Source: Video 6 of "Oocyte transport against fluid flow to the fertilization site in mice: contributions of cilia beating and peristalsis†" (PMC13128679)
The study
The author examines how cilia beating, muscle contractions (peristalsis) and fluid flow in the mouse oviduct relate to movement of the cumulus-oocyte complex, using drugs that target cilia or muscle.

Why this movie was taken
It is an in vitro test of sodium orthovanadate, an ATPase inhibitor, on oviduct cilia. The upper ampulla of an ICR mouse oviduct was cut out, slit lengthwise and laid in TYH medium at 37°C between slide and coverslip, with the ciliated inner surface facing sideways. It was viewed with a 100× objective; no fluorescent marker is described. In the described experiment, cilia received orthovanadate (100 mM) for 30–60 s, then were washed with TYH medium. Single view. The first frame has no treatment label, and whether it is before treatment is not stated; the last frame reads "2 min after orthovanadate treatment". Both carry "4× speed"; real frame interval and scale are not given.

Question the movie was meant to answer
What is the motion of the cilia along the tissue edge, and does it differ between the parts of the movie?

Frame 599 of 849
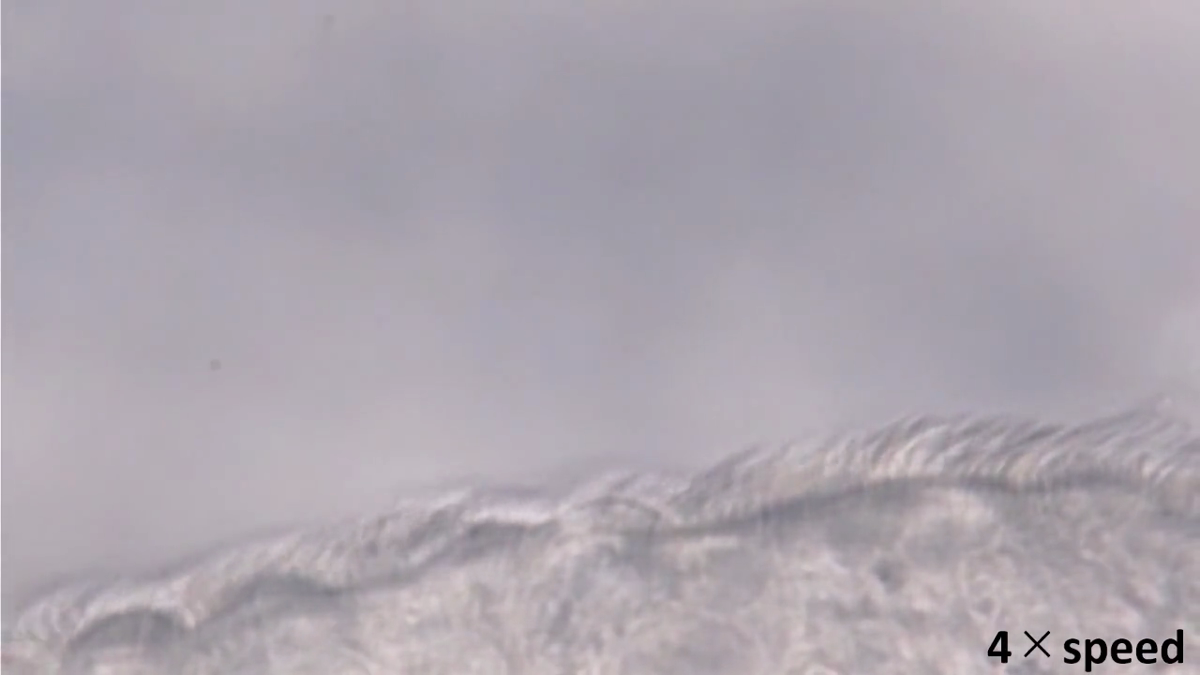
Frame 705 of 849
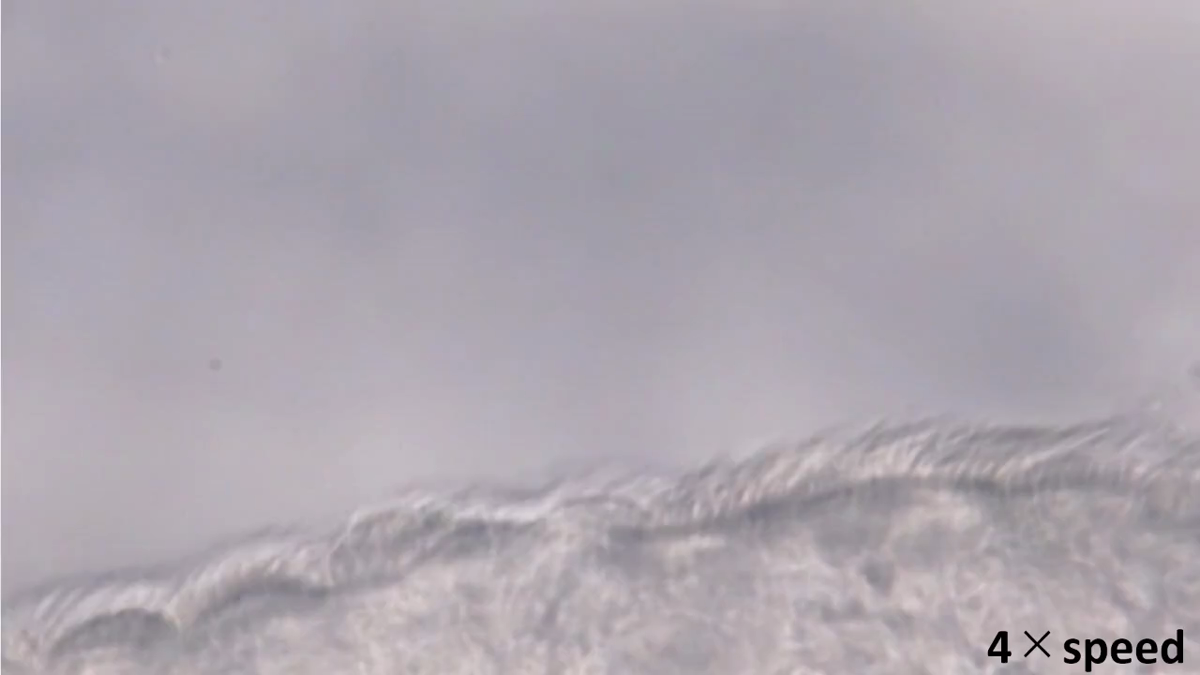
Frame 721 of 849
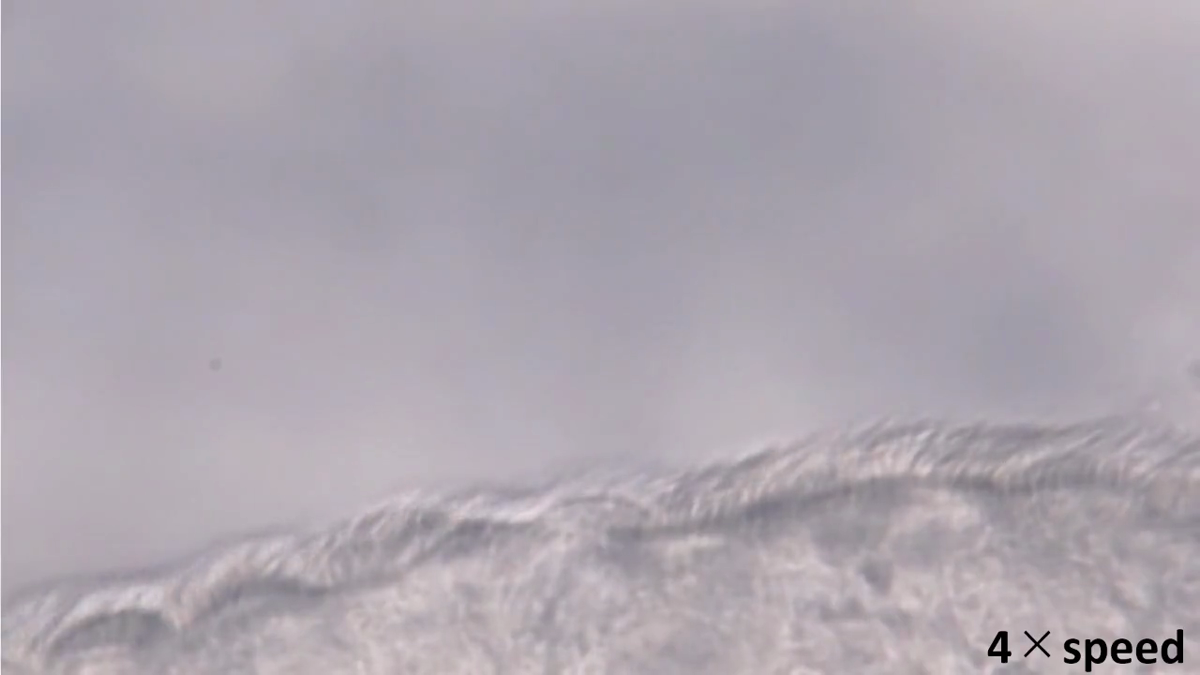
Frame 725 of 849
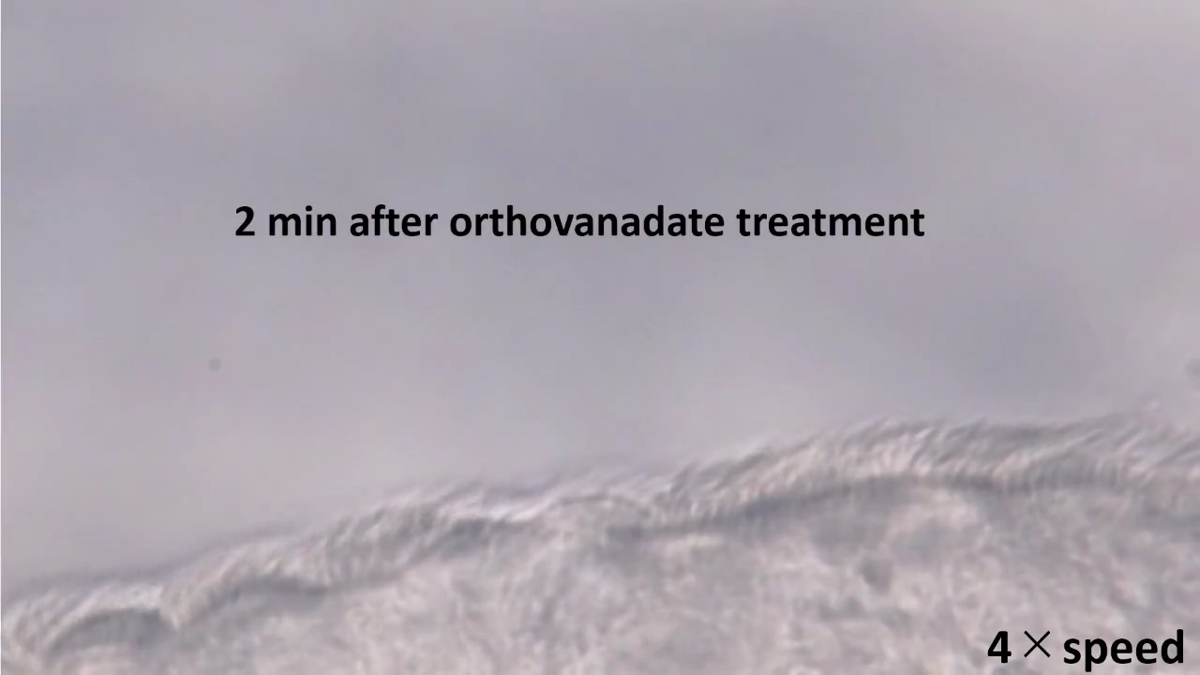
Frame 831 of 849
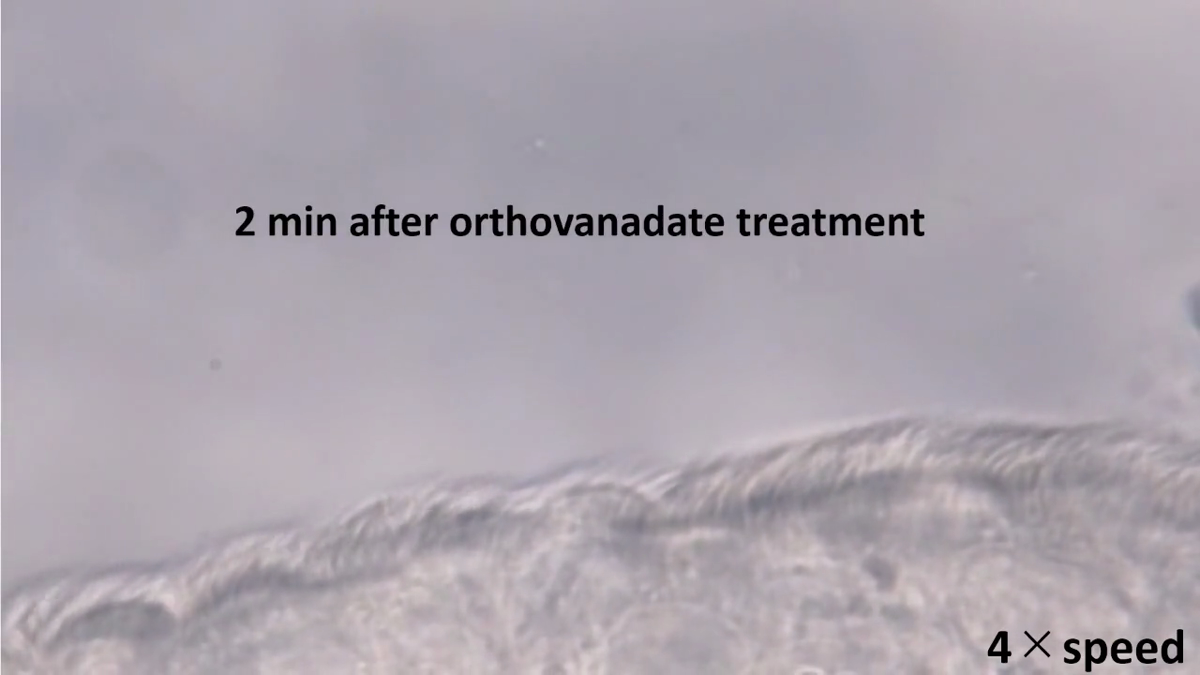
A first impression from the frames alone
Cilia stop patch by patch, out of spatial order, and some never stop. Seen: change between close samples falls first at the upper end, then beside the middle notch. The slope between them falls only later, and the cells below the middle and over the lowest dome still bend at about half strength in the last moving frames. A drug front advancing from one side should stop the slope before the notch. Known: axonemes are driven by dyneins that vanadate can trap as ADP-vanadate. Inference: neighbouring ciliated cells differ in vanadate uptake, cytoplasmic reduction of vanadate, ATP reserve or dynein sensitivity. Weak beating upstream may also keep neighbours moving through fluid coupling.

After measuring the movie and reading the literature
Drugged oviduct cilia stop patch by patch
In one movie of one mouse oviduct edge given the motor-blocking drug orthovanadate, cilia do not stop together: patches on the right go still while a patch beside them keeps moving for roughly half a minute, and patches on the left are still moving, but fading, when the movie ends.

Tests that the cause needs could not be run: the drug inlet direction is not given, beating is undersampled, and no second movie resolves cilia. This is one tissue, once.

Seen: the coat does not stop together. After registration and straightening, 8 of 12 patches collapse at different times and 4 of 12, all on the left, are still at 0.44-0.65 of their earlier level when real motion ends near frame 843. The right patches fall first (about 551-585), then the notch (about 617), the rounded cell (about 655) and the slope (720-729). A contrast-normalised measure keeps the right side first and the slope after the notch, and stopped cilia on the right stay sharp.

The strongest local evidence is at x about 857. The two sides moved equally before (ratio 1.02), then differed 1.7- to 2.8-fold in 5 of 5 windows over about 200 file frames, roughly 33 s by the movie's labels, and nearly evened out by the end. Drug dissolved in the bath should even out over such a distance much faster (inference).

Several results go against a strong claim. Only 2 of 11 boundaries develop a contrast of 2-fold or more, and one adjoins the notch, where a smooth rounded cell lies under blurred cilia that may belong to another plane. The 857 step is weaker near the cilium bases and its fitted position wanders. One right patch stops at 550 by tips but 653 by bases. Some left patches half-fall before or among the slope, depending on measure. Overall, stopping runs from right to left (Spearman -0.73), so "out of spatial order" rests mainly on the notch. "Never stop" is not shown: the left is still fading, and the paper's plot reaches zero only at 5 min.

Patches that began at different beat rates could also cross the sampling threshold at different times. Neighbouring patches of mouse oviduct cilia are already known to beat at distinct frequencies (PMC4538602). What is left as new is only unequal stopping under vanadate.

The paper states near-complete cessation at 2 min and plots the mean. Fig 4 and all three supplements were viewed and show no patches. I call this a real but modest, unrepeated observation of a known kind of patchiness; its cause cannot be told.

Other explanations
1. Drug front or access gradient from the right, about 25%. For: Spearman -0.73. Against: lasting contrast at x about 857; notch stops about 100 frames before the slope to its right, though the notch may be out of plane. Needed test: inlet direction; Supplementary Fig 2B does not relate it to the view.
2. Same decline everywhere but different starting beat rates, crossing the sampling threshold at different times, about 15%. For: the metric is aliased; neighbouring oviduct patches are reported to beat at distinct frequencies (PMC4538602). Against: nothing measured. Needed test: high-speed recording.
3. Focus, drift or overlapping cilia, about 10% for the whole pattern and about 50% for the notch. For: large drift, tip and base bands disagree. Against: contrast-normalised right-first order and sharp stopped cilia.
4. Fluid coupling keeping some patches moving: not testable here.

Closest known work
PMC4538602 (opened by passages), nearest: in vivo mouse oviduct mapping says cilia are organised in patches and neighbouring areas beat at distinct frequencies, seen before in vitro. Same: organ, species, patchy beating. Differs: no inhibitor, no stopping order. Left as new: only that patches also stop at different times under vanadate, in one tissue.
PMC2887877 (opened by passages): mouse fallopian tube beat frequency in separate cells per piece, with progesterone; differs between mice and over time. Differs: no vanadate, no neighbour map.
PMC6249098 (opened by passages): dyneins in inhibited cilia and flagella; cites Wais-Steider and Satir 1979, 'Effect of vanadate on gill cilia' (title seen only). Differs: ultrastructure, no patch order.
PMC13128679 (source): mean decline only.

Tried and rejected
Earlier wording that stopping follows cell-sized switches was dropped: only 2 of 11 boundaries show a strong contrast and the 857 step wanders and weakens at the bases. Whole-field change was too coarse. Lag structure and spectra could not give beat frequency. First registration run failed. Inlet direction not found in supplements. Movies 2 and 5 do not resolve cilia. Literature searches gave no direct match.

